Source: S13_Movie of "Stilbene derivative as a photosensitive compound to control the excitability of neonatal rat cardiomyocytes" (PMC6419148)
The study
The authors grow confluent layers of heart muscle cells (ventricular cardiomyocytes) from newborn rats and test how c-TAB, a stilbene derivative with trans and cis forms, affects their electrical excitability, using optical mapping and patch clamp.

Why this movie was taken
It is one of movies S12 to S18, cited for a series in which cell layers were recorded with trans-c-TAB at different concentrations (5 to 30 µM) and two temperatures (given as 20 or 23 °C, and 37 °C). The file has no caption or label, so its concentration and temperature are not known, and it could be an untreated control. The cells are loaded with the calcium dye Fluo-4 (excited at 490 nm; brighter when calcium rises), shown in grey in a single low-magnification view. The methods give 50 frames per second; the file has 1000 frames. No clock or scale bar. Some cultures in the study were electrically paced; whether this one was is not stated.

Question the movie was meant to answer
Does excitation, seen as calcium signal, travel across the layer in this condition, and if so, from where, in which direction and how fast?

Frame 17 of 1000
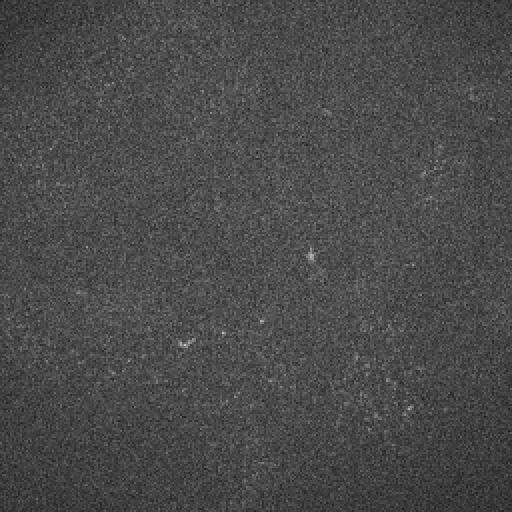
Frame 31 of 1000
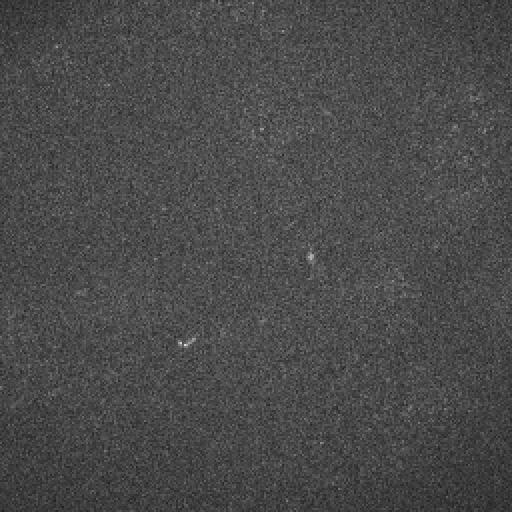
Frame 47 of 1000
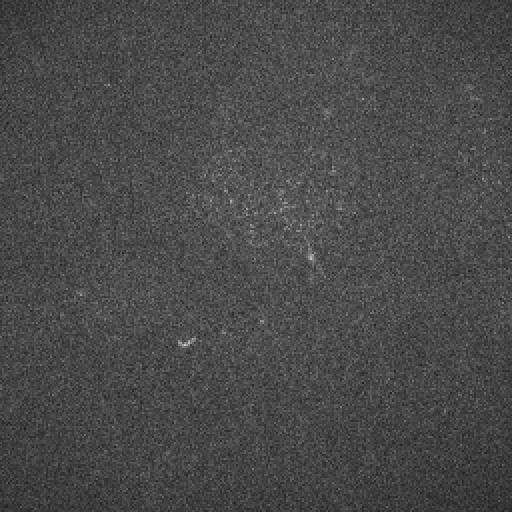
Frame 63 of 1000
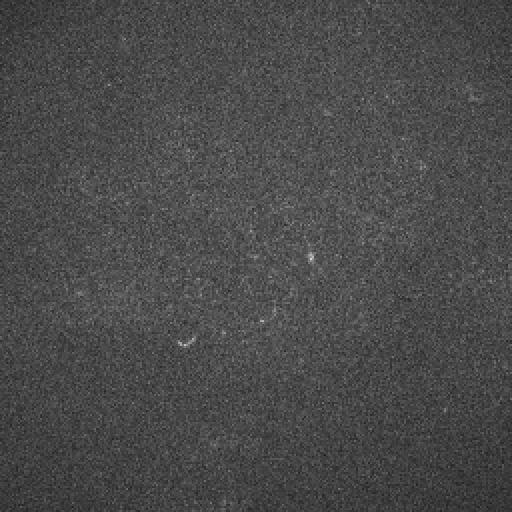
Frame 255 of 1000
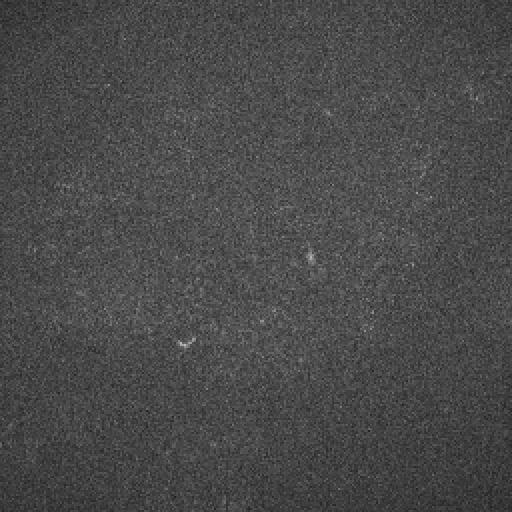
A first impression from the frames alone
A slower right-margin domain survives beside a faster spiral without being captured. The right margin fires about nine times against about 16 turns of the spiral, always descending from the upper right. Its timing slides relative to the turn, so it is not a fixed one-in-two response. In a well-coupled excitable sheet the faster source normally takes over slower regions. Coexistence for the whole record therefore implies that something along this border blocks or delays entry. A Wenckebach-like response, mostly one beat per two turns with an occasional two per three, would fit. So would an independent slower source outside the view protected by block.

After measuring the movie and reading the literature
A slow heart-cell border survives beside fast spiral
In one sheet of rat heart cells, a strip along the right edge beats 8-9 times while a rotating wave beside it fires 16 times; its rhythm slides against the rotating wave, although part of the border does let those waves in, and what drives the strip lies outside what the movie shows.

What cannot be settled comes first: the driver of the slow strip is outside the view, there is one dish, and the tissue at the border was never stained.

The observation holds. The left and centre of the sheet are driven by a genuine rotating wave (winding +1 at 6 of 6 radii) with a period of 30.9 distinct frames and 16 beats. A sharply bounded strip on the right fires 8-9 times, its waves descending from the top with the same delay in 7 of 7 beats.

The strip does not simply answer every second turn. At 8 of 8 sites the mean interval is shorter than two turns (61.86 frames); at its lower end it is 59.12±0.14, steady to 0.8 frame. But only 3 of 8 sites are that steady. No small transient accompanies the skipped turns at 6 of 8 sites; at two, including the lower end, the test sits at or just above its null.

'Without being captured' is too strong. At 3 of 27 border rows margin beats are tightly tied to spiral arrivals, fronts are visibly joined, and the upper right slips a full turn through shortened intervals of 1.63 and 1.80 turns.

Of the reader's two mechanisms, classical Wenckebach fits the count (15 turns in 8 intervals) but not the timing, since delays shrink rather than grow and reset. A slower, partly protected source fits S13 better. The supplement identifies S12 as control and S13 as 5 uM; the strip is already in the control, so the drug did not create it. In 3 of 3 movies at 15-25 uM, with fast activity gone, the right side still fires and sends waves leftward. That it is the same source is inference; in S16 it begins at the mid right edge.

Evidence against is substantial. The ratio stays near two as dose lengthens the fast period. At 10 uM no site is clock-like, part of the strip locks at 2.00, and 66% of slow pixels follow the fast phase better than their own clock (43% in S12, 32% in S13). The top drifts less than one turn in the record. I therefore give the independent, modulated source about 50% and a spiral-driven strip about 38%.

The paper reports only velocity against dose. The nearest work opened is a simulation of 1:2 block of a spiral at a heterogeneity (PMC4935945). What remains is one unreported, single-dish case of a known kind. A wider field and a longer record would decide it.

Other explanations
1. Strip driven by the spiral, either Wenckebach-like (2:1 with an occasional 3:2) or by an off-view path whose delay slowly shrinks: about 38%. For: seven 2-turn and one 1-turn response give the 15 turns in 8 intervals at the upper right; joined fronts at 3 of 27 rows; ratios 1.91, 1.89, 2.03 stay near 2 while T changes from 28.4 to 34.9; S14 locking at 2.00; the top slides only 0.68 turn in the record. Against: at the top and r46 in S13 there is no long-then-short catch-up, and delays shrink rather than grow.
2. Electrical pacing off view: about 8%. For: some cultures were paced. Against: intervals vary within and between movies.
3. Artefact or other: about 4%. Against: sharp stable border, positive control.
4. Fixed 1:2 block: rejected for S13 only.
A focus and an off-view re-entry are not distinguishable and both fall under the kept explanation.

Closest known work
Nearest opened: PMC4935945 (passages), a simulation in which a spiral meets a region of longer refractoriness and each second wave is blocked (1:2 'Wenckebach' block). Same: fast spiral, border, about half-rate region. Differs: model, driven, block zone grows to the spiral. Left as new: only the sliding, non-2:1 rhythm in one cultured layer.
PMC4829862 (opened, passages): neonatal rat monolayers with fibroblasts and less Cx43 show alternans islands, block and re-entry; pacing-induced, not two coexisting rates.
PMC4452796 (opened, passages): spontaneous re-entry and multiple activation sites in neonatal rat layers; no two-rate phase analysis in passages read.
PMC10604593 (opened, passages): review; spirals pinned to micro-heterogeneities.
PMC5644204 (opened, passages): co-culture slowing favours re-entry; no two-domain result in passages read.
PMC12666964 (search opening only): clinical parasystole defined by entrance block, constant interval and fusion beats.

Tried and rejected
Fixed 2:1 response in S13. Hidden every-turn transients: not found at 6 of 8 sites, undecided at 2. The 'fast power' map was discarded because the slow rhythm's second harmonic (about 29.5 frames) falls in its band. A derivative onset detector gave spurious beats and was replaced by half-rise timing. Nine literature searches found no experimental match; searching open titles and abstracts cannot exclude older work on frequency domains or parasystole in culture.
Corrections to my first draft: the r46 slope differs from 2T by about 20 fit errors (8 beats), not 11; nine searches, not ten; source probability lowered from 60% to 50%.

